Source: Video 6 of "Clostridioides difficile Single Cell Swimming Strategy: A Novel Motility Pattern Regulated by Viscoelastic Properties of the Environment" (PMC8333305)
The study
The authors film the gut bacterium C. difficile, which carries flagella all around the cell, and track thousands of single cells to describe how they swim and whether the physical properties of the medium matter.

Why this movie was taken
It is one of three repeats of a concentration series with polyvinylpyrrolidone (K90 PVP), a long-chain polymer that raises the matrix elasticity of the medium. Strain 630Δerm, in 10% BHIS broth/PBS with PVP, sealed under a cover slip anaerobically and filmed at room temperature. 10x phase contrast, inverted grey-scale, no fluorescence: bacteria appear light on dark. Recorded at 30 frames per second. Excerpts in rising PVP: the series is 0.4, 0.8, 1.6, 3.2, 3.6 and 6.4% (w/v). The first frame is labelled 0.4%; the last shown has no label. The clock at top right (apparently seconds) reads 0.000 in the first frame and 10.433 in the last; from the frame count it probably restarts with each excerpt. Scale bar 20 µm.

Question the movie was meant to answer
Does the movement of individual C. difficile cells depend on PVP concentration, and if so, how?

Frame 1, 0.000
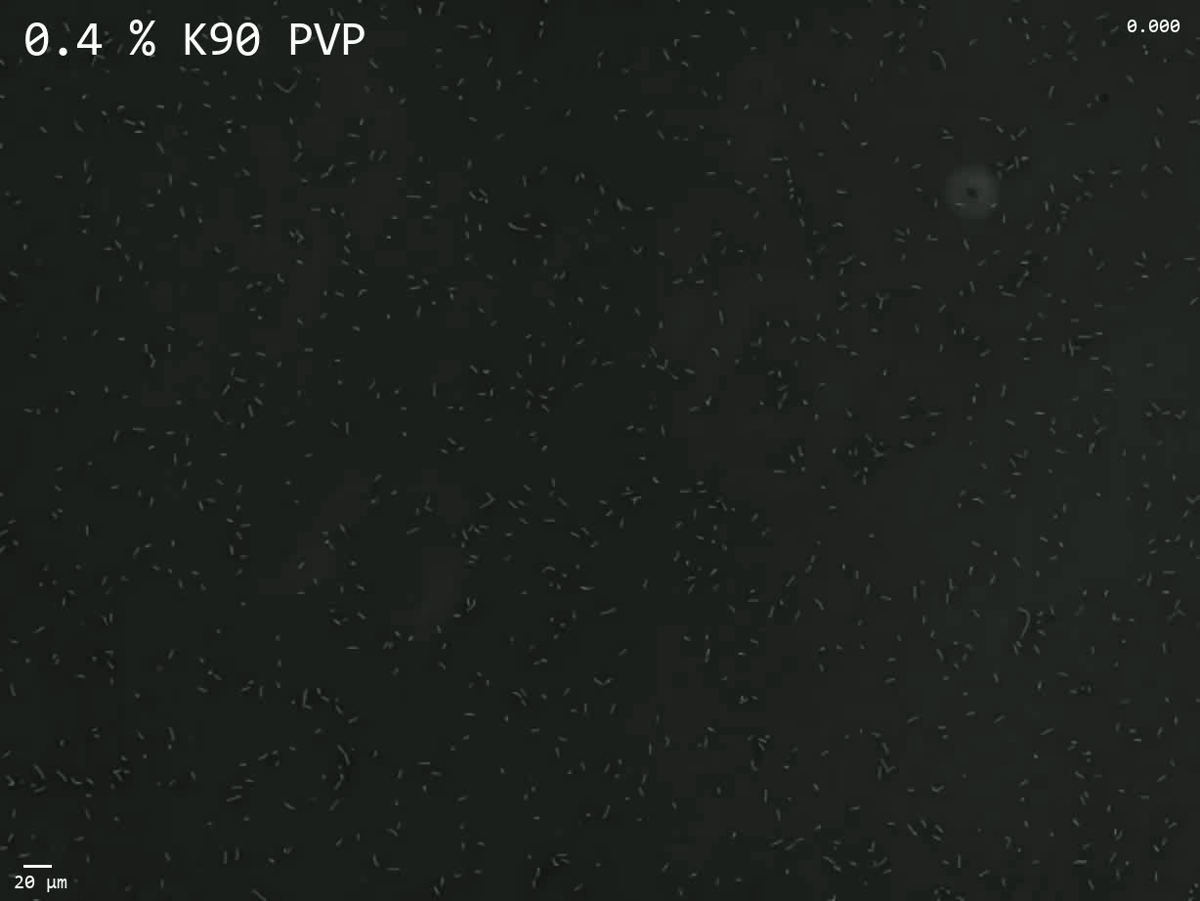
C. difficile swims with flagella distributed all around its rod-shaped body. Each helical filament is turned by an ion-driven rotary motor in the cell envelope, and in better-studied bacteria with this arrangement, such as *E. coli*, the filaments gather into a bundle that pushes the cell forward, while changes in motor rotation reorient it. Whether C. difficile steers this way cannot be assumed. The surrounding fluid is the other half of the machine: at this scale inertia is negligible, so thrust and drag both depend on how the medium resists the body and filaments. Long PVP chains add viscosity as well as elasticity, and could alter bundle formation, speed, run length or turning, so the series alone may not separate the two effects.

At 0.4%, the lowest dose, many hundreds of cells lie dispersed, mostly as single rods several micrometres long, with a few longer, bent forms that are probably undivided cells or short chains. They point in all directions, without shared alignment or large clumps, so each can largely be followed as an individual. Flagella are too thin to see here, and one still cannot show which cells are swimming; motility at this dose, the reference for the series, must be read from the next frames.

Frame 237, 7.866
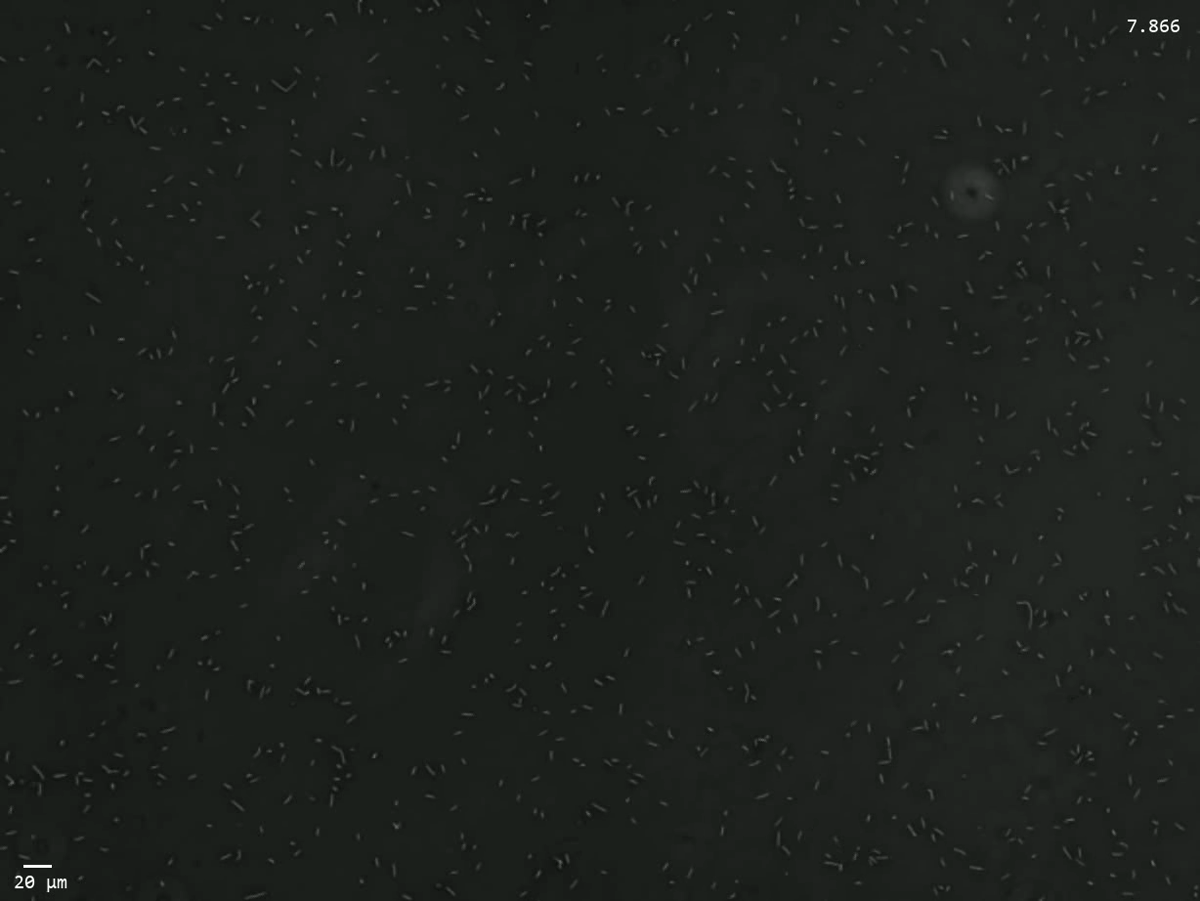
At 0.4% PVP, C. difficile drives itself back and forth on the spot. Followed about every 0.13 s, a typical rod steps about 0.8 µm along its own length but only 0.2 µm sideways, and the next step usually undoes the last. Diffusion favours the long axis only slightly and should shift a free 5 µm rod by just 0.2–0.3 µm in that time, so flagellar motors are probably turning and the direction of thrust flips several times a second, perhaps faster than I can sample. In the authors' film of this strain in undiluted broth without PVP, lengthwise and sideways steps are nearly equal, so the shuttling is not simply how a rod jiggles.

Because the strokes cancel, cells make little headway: those I can follow end a median of about 3.6 µm, less than a body length, from where they began 7.9 s earlier. Loose groups therefore stay recognisable while their members turn, and several long, bent forms, probably flexible chains or unseparated cells, stay put as their curve opens or sharpens. The motors appear competent at this dose; what is missing is thrust that lasts in one direction.

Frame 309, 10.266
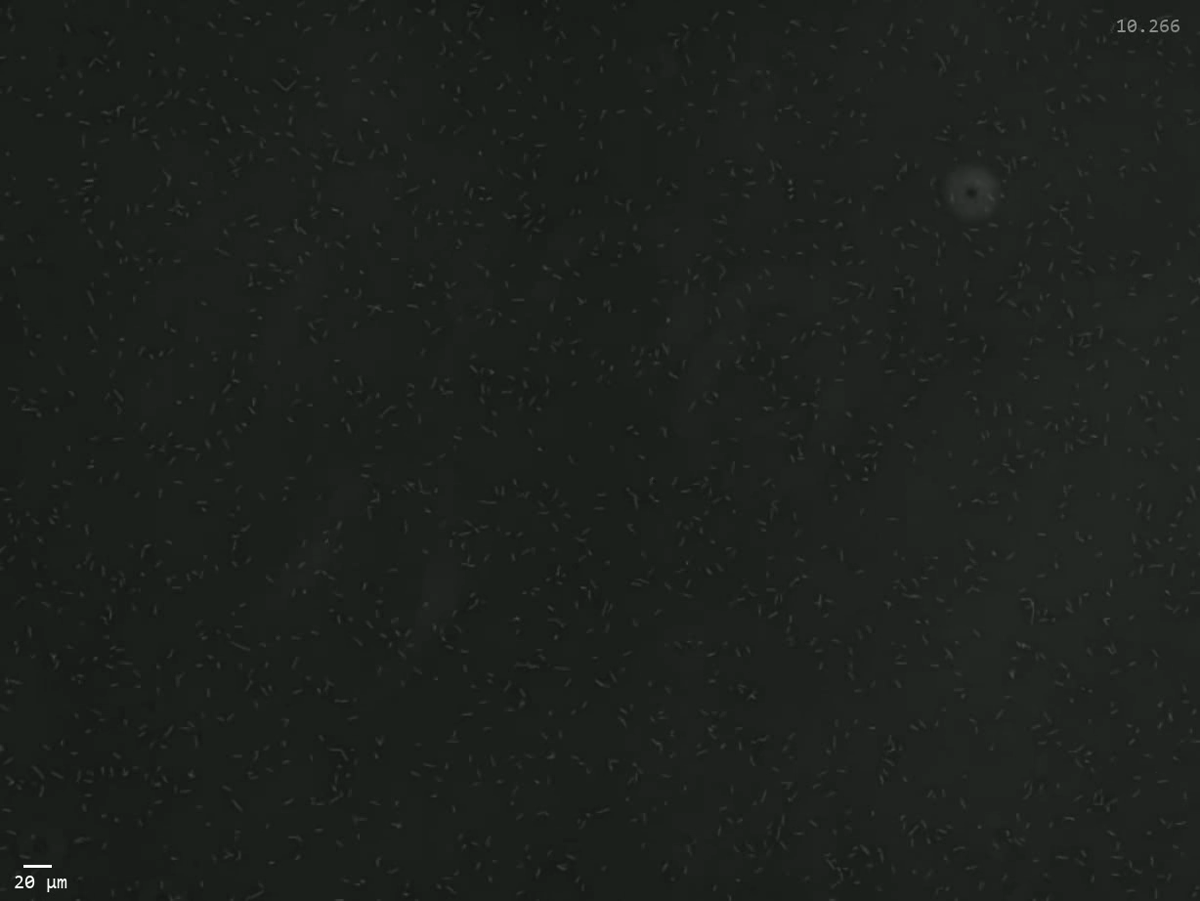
Through the rest of the 0.4% excerpt, C. difficile keeps shuttling in place without dispersing. From 7.866 to about 9.9 s the cells I can follow end a median of only 1.7 µm from their starting points, and almost none advances faster than 4 µm/s, so neighbours keep the same arrangement and the bent chains hold their places. Meanwhile most rods still step back and forth by about a micrometre along their own length, and many swing round to new headings, some through a right angle within a second or two.

The stepping is too large and too strongly aligned with the body to be diffusion alone, so motors are probably running while thrust keeps switching direction. Opposing bundles at the two ends, or motors reversing together, could both do this; the filaments are invisible and cannot decide it. A small minority barely moves and may be attached or inactive.

The sudden crowd of fainter rods at 10.266 is not growth: the old cells remain while the clock dims, so this is probably a dissolve into the next excerpt, and motion should not be read across it.

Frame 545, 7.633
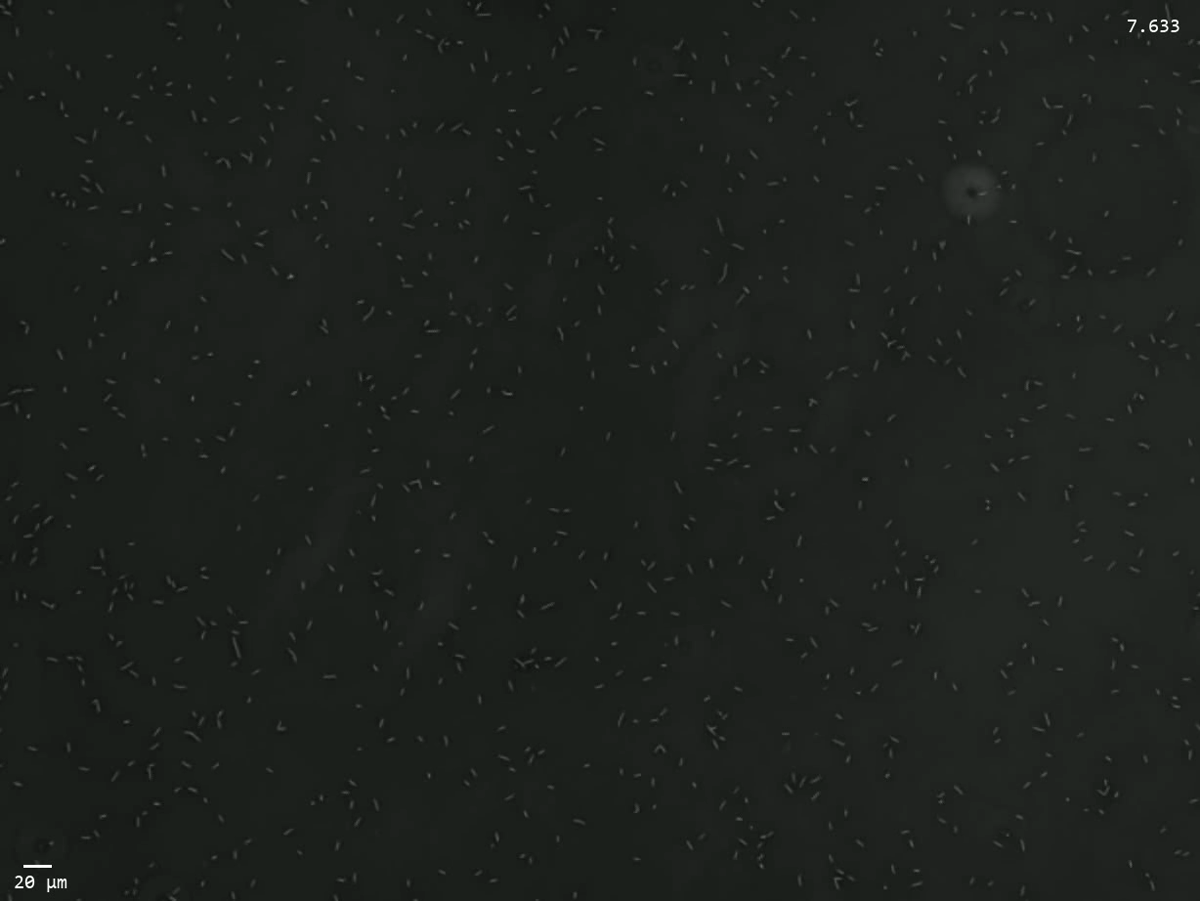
At 0.8% PVP, C. difficile still shuttles rather than travels, but each stroke is slower and longer. The clock has restarted with a new population, which supports reading the earlier crowding as a dissolve. Rods now keep moving one way for roughly a quarter of a second, cover about 2 µm along their own length, then back up; at 0.4% successive steps had already cancelled by the next view. Steps along the body are about five times those across it, so flagellar motors are probably driving them.

Net progress stays poor. From 1.1 to 7.633 s the cells I can follow end a median of about 4 µm, less than a body length, from their starting points, so groups reshuffle internally without dispersing. Single cells also reorient readily, one swinging through much of a right angle within a few seconds, which argues against firm attachment. More polymer may be lengthening the interval between reversals, perhaps because a higher load makes motors switch less often, though this is a different sample and bundle stability could matter instead.

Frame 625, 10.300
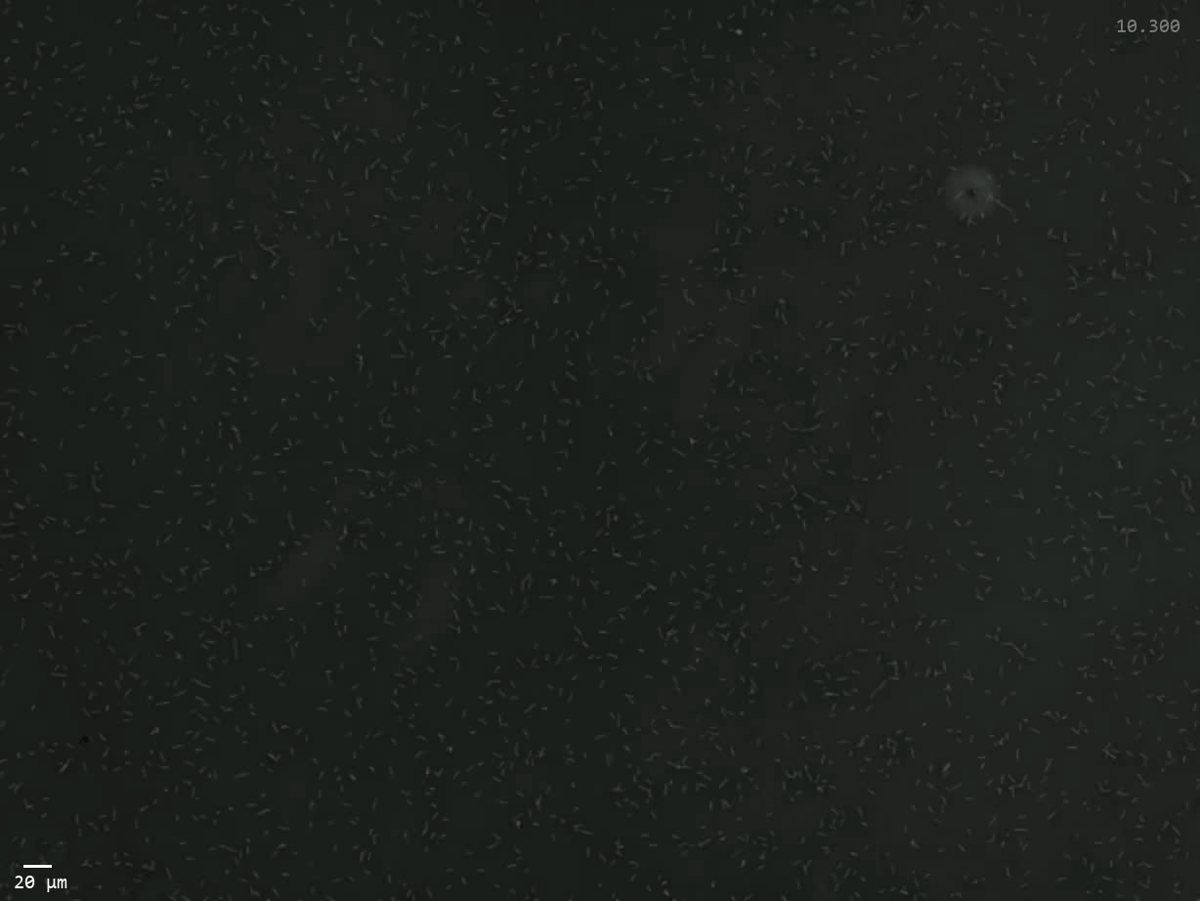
At 0.8% PVP, C. difficile keeps shuttling to the end of the excerpt, so its motors work without giving clear travel. Between 7.633 and 9.8 s the cells I can follow end a median of about 2.4 µm from where they began, and virtually none keeps up even 4 µm/s. Loose clusters and the gaps between them therefore persist. Within that small net movement, most rods run about 2 µm along their length, stop and run back, roughly twice a second.

Diffusion alone could tilt a 5 µm rod by roughly 20° over this period, so some of the turning is passive, but it cannot produce regular backing along the body axis. The limit on progress is thus the frequent reversal of thrust, not an absence of thrust. Whether single motors switch direction or bundles at opposite ends take turns cannot be seen.

The fainter, denser rods at 10.300 are probably the next sample dissolving in, as before. Their greater number reflects a different field or preparation, not a response to PVP.

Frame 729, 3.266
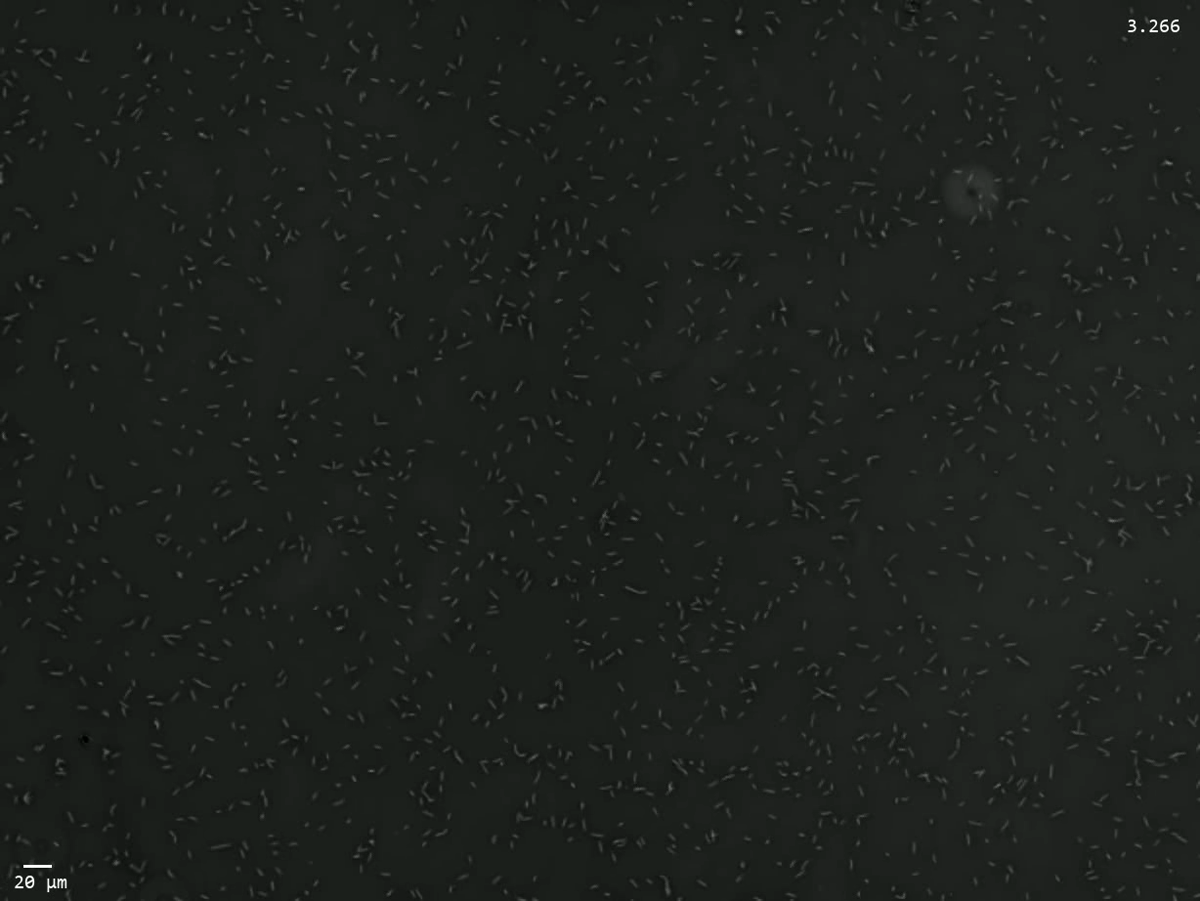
At 1.6% PVP, C. difficile swims back and forth over about a body length, and the reversal that limits it can now be followed cell by cell. The restarted clock and the 1.6% label confirm that the earlier crowd was the next sample fading in. A rod typically runs 5–6 µm along its own axis for about a second at 7–8 µm/s, stops, and retraces much of the path without turning round, so a full cycle lasts about 2 s. Cells I can follow lie a median of 4.3 µm from their start after 1 s but only 3.7 µm after 2 s, because many are on the way back.

This explains why neighbours change from view to view while broad crowded and sparse regions persist. Strong thrust that reverses end for end is unusual for a bacterium with flagella all around it, but short back-and-forth runs of about 3–15 µm have been reported for C. difficile in such media (PMC10889297). The longer strokes than at lower doses could mean that load delays motor switching or that bundles stay together longer; elasticity, viscosity and sample differences remain unseparated.

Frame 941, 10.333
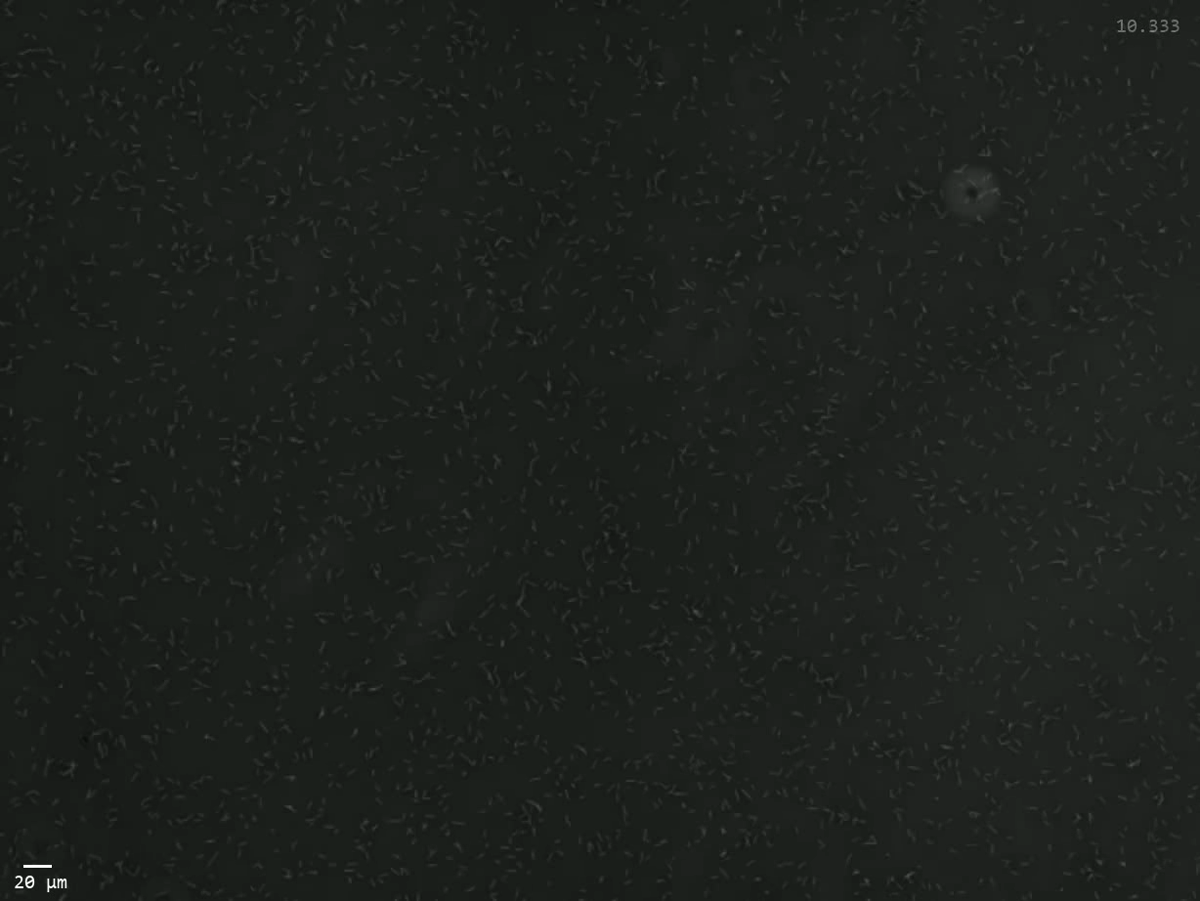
At 1.6% PVP, C. difficile keeps up its back-and-forth swimming throughout the excerpt. Between 3.266 and 9.1 s, small groups of rods look different at nearly every view because each cell runs out and back along its own axis about every 2 s, independently of its neighbours. Nearly every moving cell I can follow reverses at least once. Net progress is modest: a median of about 4 µm in 1 s, slightly less after 2 s, and about 7 µm, little more than a body length, after nearly 6 s. A minority goes farther, with about one cell in six more than 8 µm away after 2 s.

Bulk flow would carry groups along intact, and I see no shared direction. Flagellar motors are therefore delivering strong thrust, but its sign changes before most cells leave their neighbourhood. Each reversal is not a perfect retrace, so the paths fan out slowly, like a search of a small area. The rhythm is steady across the excerpt, which suggests a property of the cells in this medium rather than collisions.

The fainter, denser rods at 10.333 are probably the next sample dissolving in.

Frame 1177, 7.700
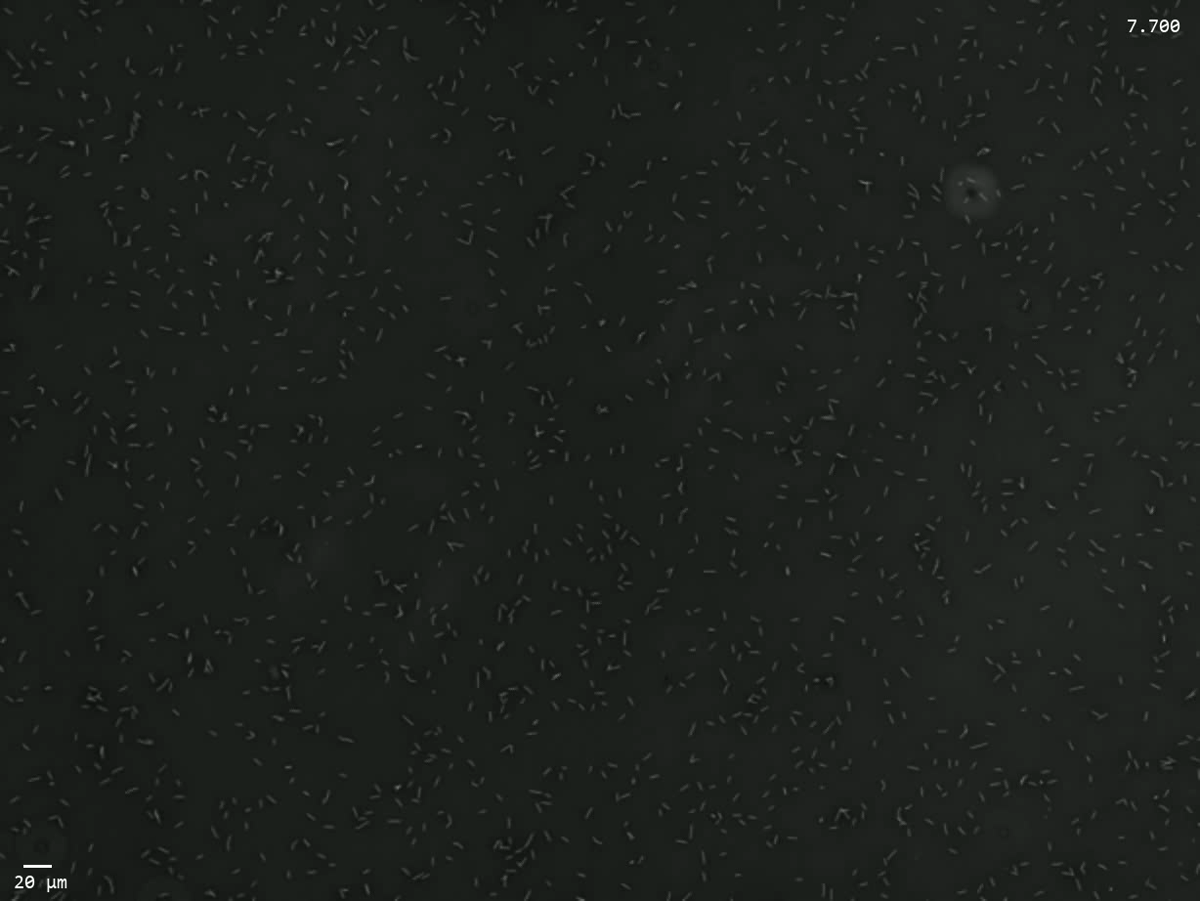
At 3.2% PVP, C. difficile splits into two behaviours: cells that swim away in long, smooth curves and cells that do not move at all. Of the cells I can follow, somewhat under half shift by less than 1 µm in a second, while about four in ten advance faster than 4 µm/s, typically at 12–13 µm/s. The swimmers no longer go back and forth on a 1 s rhythm. They hold one direction for several seconds, and many cover 25 µm or more in 2 s, some in loops, without common drift.

The still rods keep within about 0.2 µm of one spot for up to the whole excerpt. Free cells would diffuse slowly even in a more viscous fluid, so these are probably stuck to the glass rather than merely paused. They keep parts of each group in place while swimmers pass between them. For the swimmers, diffusion is negligible and the motors now give lasting one-way thrust against more drag. One explanation is that higher load makes motors reverse less often; another is that the polymer helps the filaments bundle. This dose cannot choose between them.

